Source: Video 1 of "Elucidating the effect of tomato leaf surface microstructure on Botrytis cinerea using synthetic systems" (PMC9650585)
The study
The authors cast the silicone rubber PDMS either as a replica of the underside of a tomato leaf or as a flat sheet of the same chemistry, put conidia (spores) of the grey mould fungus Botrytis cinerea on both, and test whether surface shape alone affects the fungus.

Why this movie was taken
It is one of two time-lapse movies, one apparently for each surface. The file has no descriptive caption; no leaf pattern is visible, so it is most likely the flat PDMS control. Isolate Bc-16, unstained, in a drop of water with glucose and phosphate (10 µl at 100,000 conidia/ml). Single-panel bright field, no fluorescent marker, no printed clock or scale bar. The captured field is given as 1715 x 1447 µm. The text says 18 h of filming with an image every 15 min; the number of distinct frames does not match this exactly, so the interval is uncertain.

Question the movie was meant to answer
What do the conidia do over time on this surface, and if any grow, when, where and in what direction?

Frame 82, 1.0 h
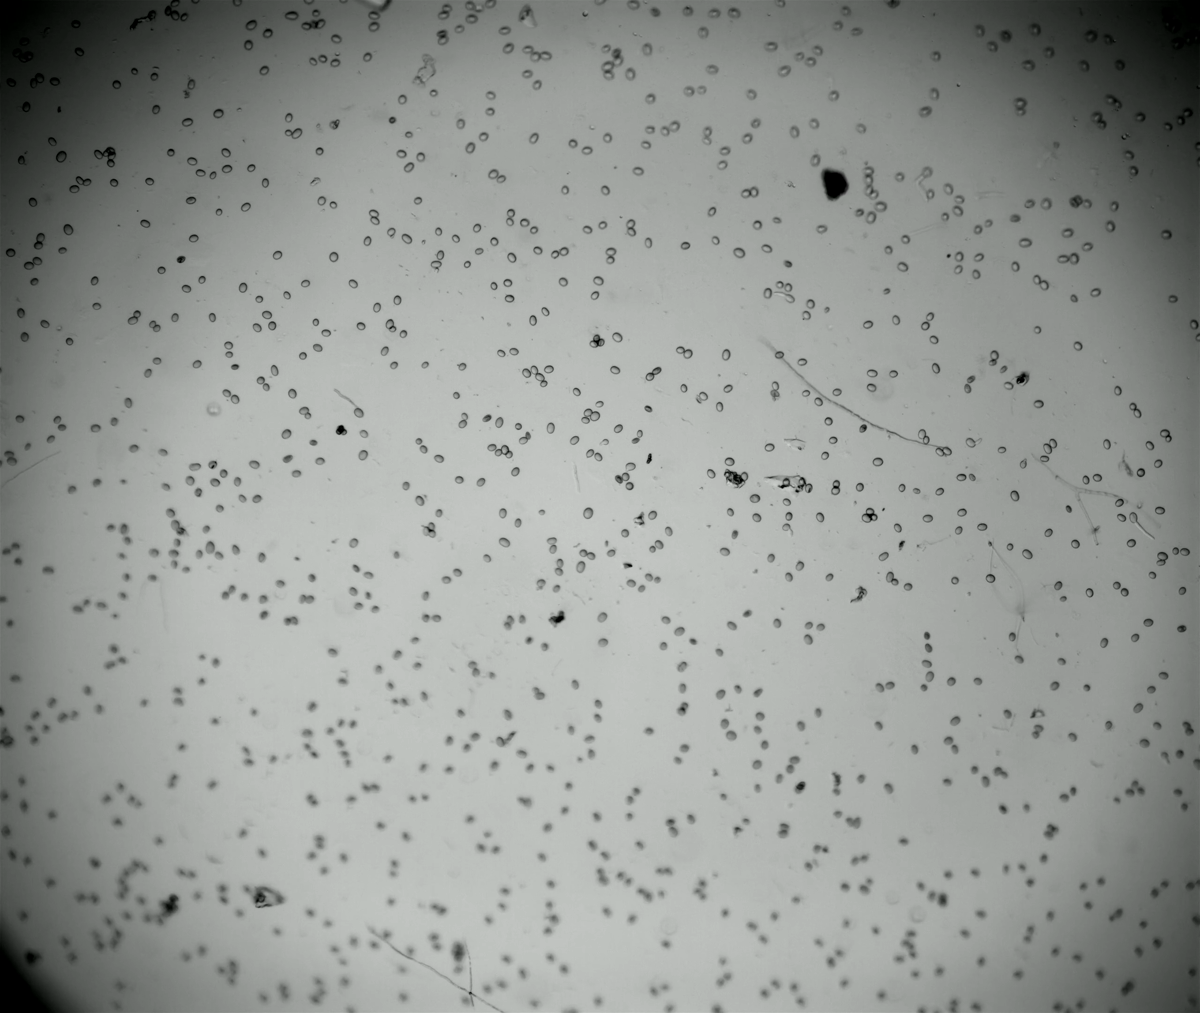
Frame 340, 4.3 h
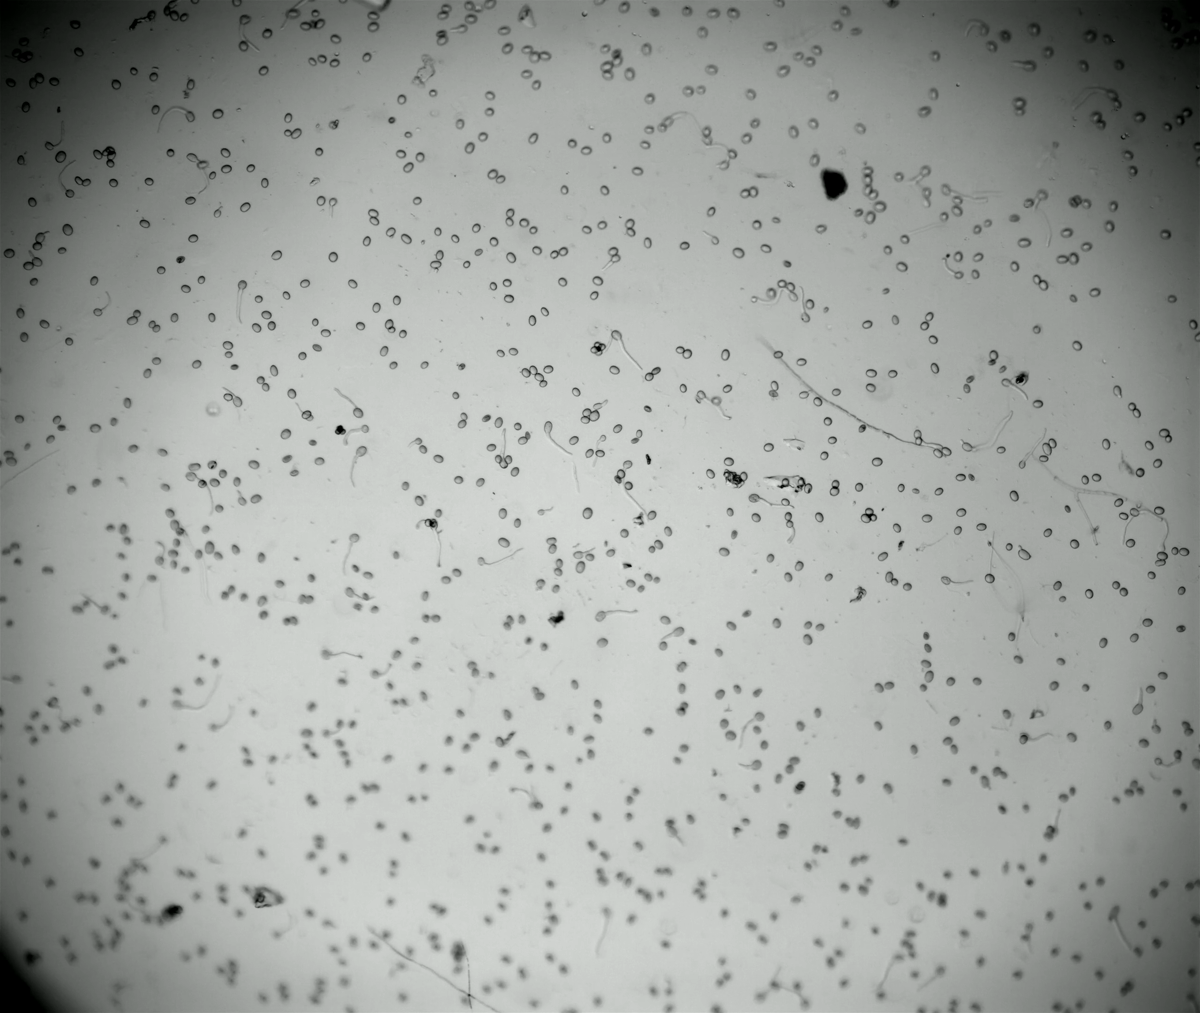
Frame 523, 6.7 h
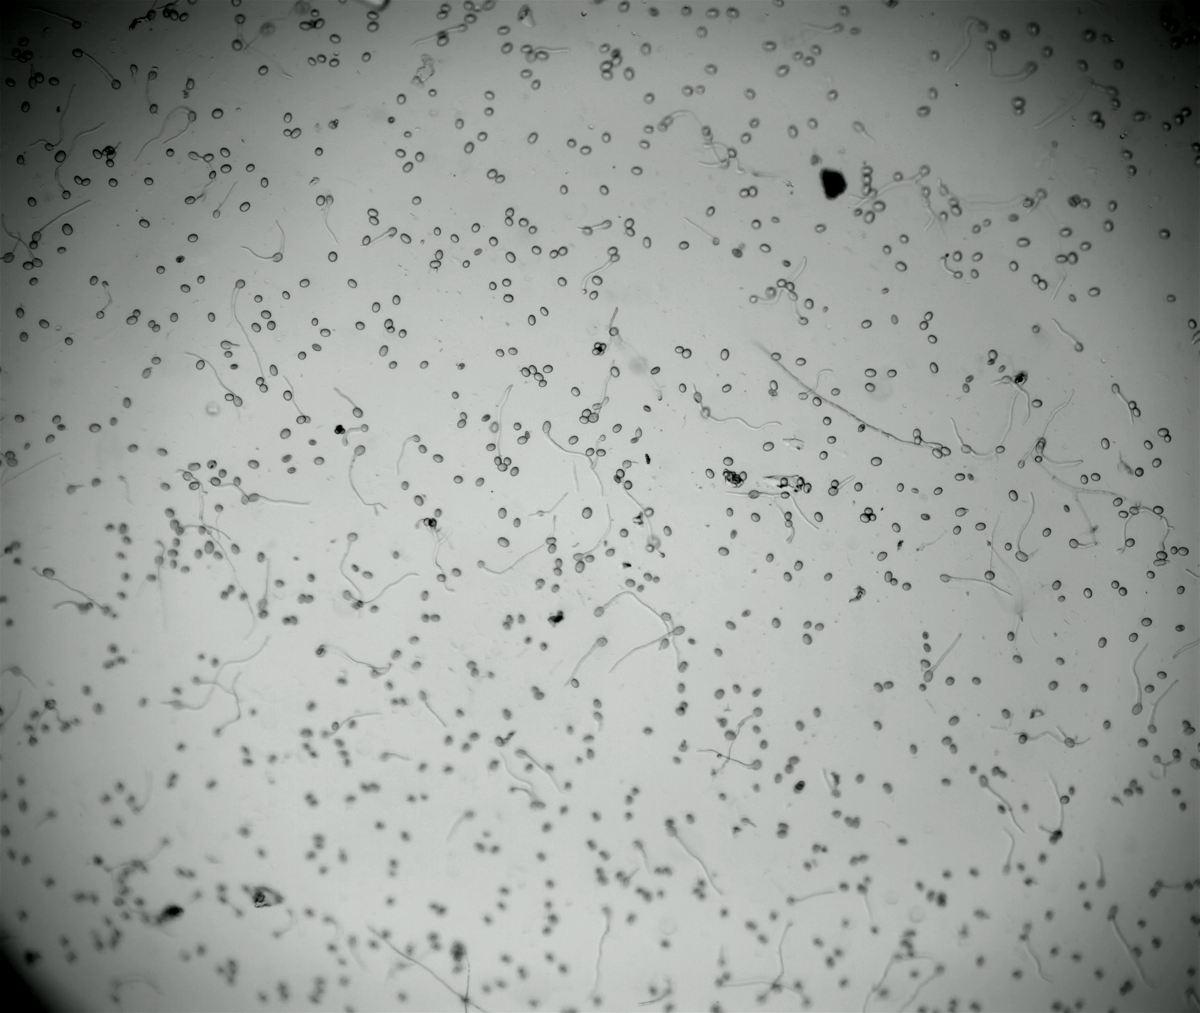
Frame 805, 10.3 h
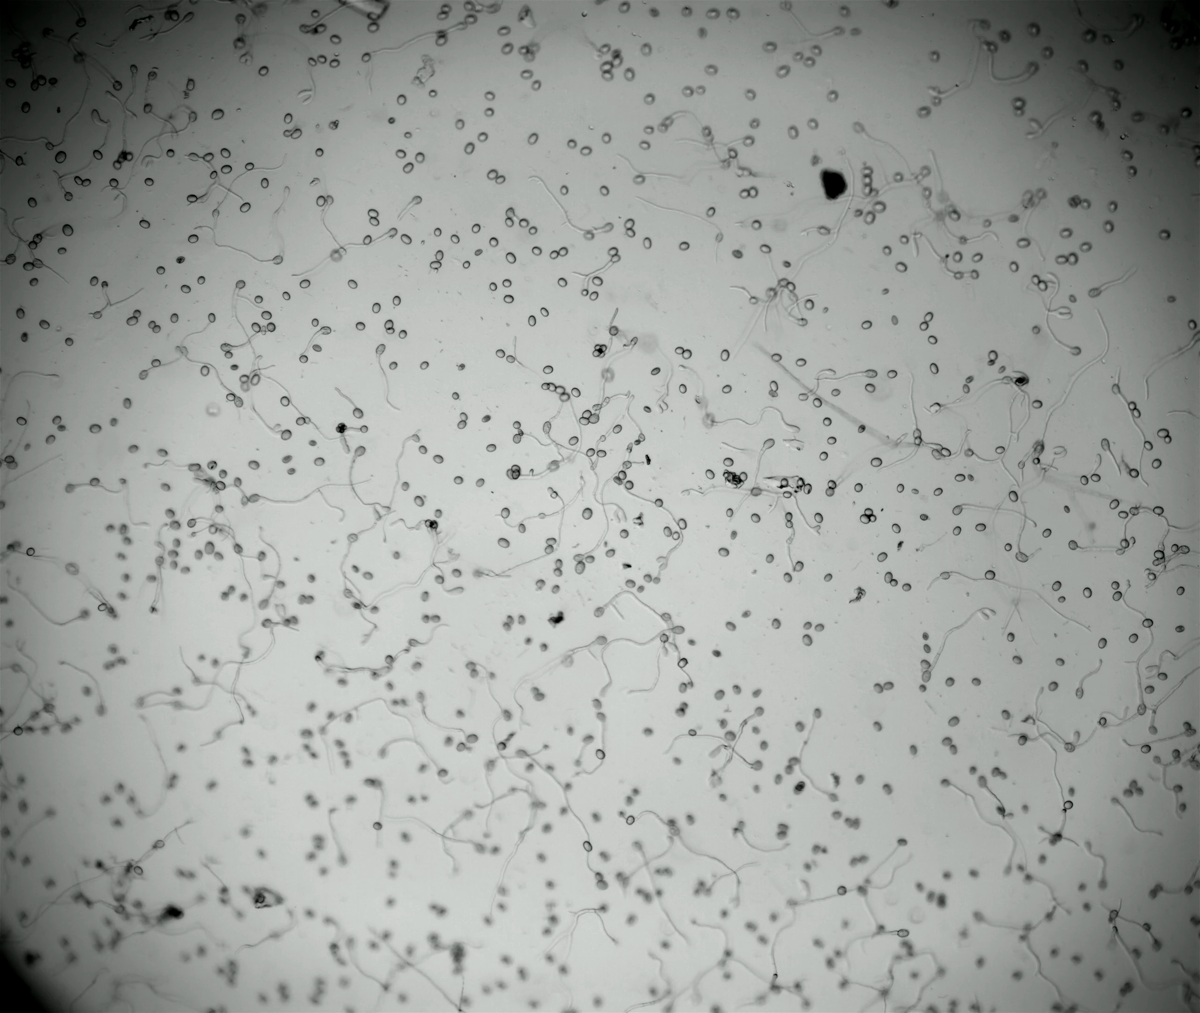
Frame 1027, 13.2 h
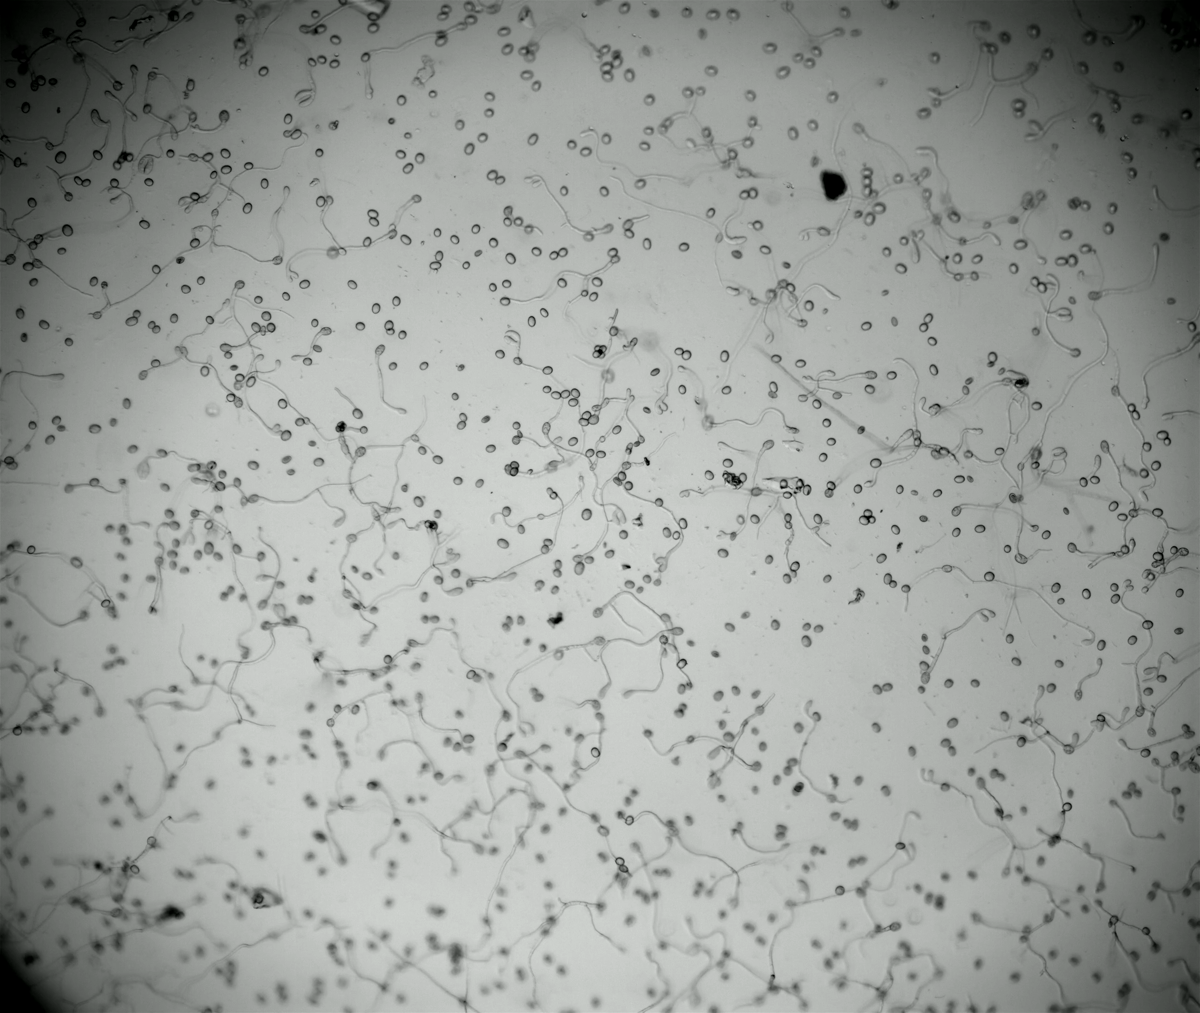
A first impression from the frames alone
A young, unbranched germ tube makes a terminal fork hours before the later claws. Seen: a tube that was a simple curve at about 5.7 h has a small terminal fork by about 6.2 h. The fork then stays nearly in place and thickens through 8.7 h, with no visible spore or hypha at its tip when it forms. Established knowledge as cited in the notes: infection cushions are reported to need mature, branched hyphae. Inference: either a first germ tube can enter a claw-like programme on a hard hydrophobic surface, or this is a distinct contact response or stalled dichotomous branching that only resembles a cushion start. The summary dates claws from about 9.3 h, so the earliest case may be about 3 h older.

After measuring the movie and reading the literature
A young fungal tube stalls and forks early
About six hours into filming, one grey mould germ tube on flat silicone turned, nearly stopped, budded just behind its tip and became a two-pronged fork; two other tubes checked did the same about an hour later, and the paper already mentions such stalls and divisions.

Grey mould spores on a hard, water-repelling surface usually send out a tube whose tip swells into an appressorium, a simple penetration structure. Claw-like infection cushions come later, from branched hyphae. The first reader proposed that one young tube forked in a claw-like way hours too early.

No cushion identity can be tested here: there is no marker. The 'hours early' part also fails. The focal bud appears at 6.0 h; five other forks or stubs start between about 6.5 and 7.8 h, and one tube touching a conidium is forked by about 5.7 h.

The fork itself is real. One tube near x=359, y=451 grows as a single curve to about 108 um, turns at 5.47 h and buds at 5.99 h. Its tip slows from 41-49 um/h to 18, 10 and finally about 1.4 um/h. This link with arrest holds in 3 of 3 forking tubes tracked, while 1 of 1 unforked tube in the field kept 43-47 um/h (the last read by eye). The bud lies on the side, 7-12 um behind the apex, so this is not a splitting tip. The side prong widens modestly and unevenly, 3.8 to 5.2 um, while the shaft stays at 3.2-3.4. Focus is stable and the site was clean; neighbouring hyphae arrive over two hours later.

The later fate is mixed. The focal prongs and at least one prong of tube C regrow; tube D stays arrested and swollen to 13.3 h. None of these three becomes a cushion while focus lasts, which is short of the 16-18 h reported for cushions.

The best explanation, about 72%, is a stalled germ tube branching just behind its tip with appressorium-like swelling. Stall and branch are seen; the trigger and the appressorium identity are untested. Published appressorium times of 6-8 h fit. The statement that conidial germ tubes cannot make cushions is not challenged.

The source paper already says that tubes in these videos stagnate, reorient and sometimes divide there, and that 'short stagnations and division could also be observed on flat PDMS'. All four figures were opened; none plots branching. What remains new is timing, speed and slight thickening by 7-8 h, against 'mainly after 12 h'. Video 2 shows two similar tips among six sites, less clearly.

Verdict: a measurable example of behaviour the authors described; low novelty.

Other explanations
1. Infection-cushion start from a first germ tube. For: short blunt prongs; D stays swollen and arrested to 13.3 h. Against: 0 of 3 tracked forks (A, C, D) multiplied into a cushion by 13.3 h and 2 of 3 regrew; cushions are reported from about 16-18 h, later than usable focus, so not fully excluded; conidial germ tubes are said to lack the ability. About 0.07.
2. Ordinary vegetative branching. For: lateral bud, later extension in A and C. Against: 3 of 3 forks coincide with slowing, while the unforked control later branched near its spore, far behind its tip. About 0.16.
3. Contact with an object or hypha. For: H forks against a conidium. Against for the focal tube: both hyphae arrive over 2 h after the bud; clean site. A surface flaw too small to see is untested. About 0.04.
4. Crossing hypha, focus or splicing artefact. Bud grows continuously at stable focus. About 0.01.

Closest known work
Nearest: PMC9650585 (source, opened): same stall, turn and division on flat PDMS in the same movie. What is left as new: only the timing (bud at 6.0 h), tip speeds, the lateral position of the bud, and modest widening by 7-8 h, before 'mainly after 12 h'.
PMC3485016 (opened, passages): curved, swollen germ tubes as appressoria at 6 h on Teflon; no fork timed in passages read.
PMC7914984 (opened, passages): appressoria at 7 h on PVC and glass, first cushions about 16 h.
PMC6637910 (opened, passages): appressoria at 8 h, cushions about 18 h on glass.
PMC11766268 (opened, passages): says conidial germ tubes cannot form cushions until they branch and mature; not contradicted here.
PMC6213358 (Sclerotinia compound appressoria): seen in search, not opened.

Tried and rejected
Crossing hypha: arrivals too late. Visible debris: none. Drift, focus or splicing: stable until about 13.5 h. Apical split: bud is lateral. Field-wide slowdown: unforked tube kept its speed. Unique or hours-early event: rejected by tile survey and site strips. Not done: a count of all tubes, blinded scoring, or a rate of forking per tube. Failed: neighbour-tip width control. Seven searches found no closer timed account.

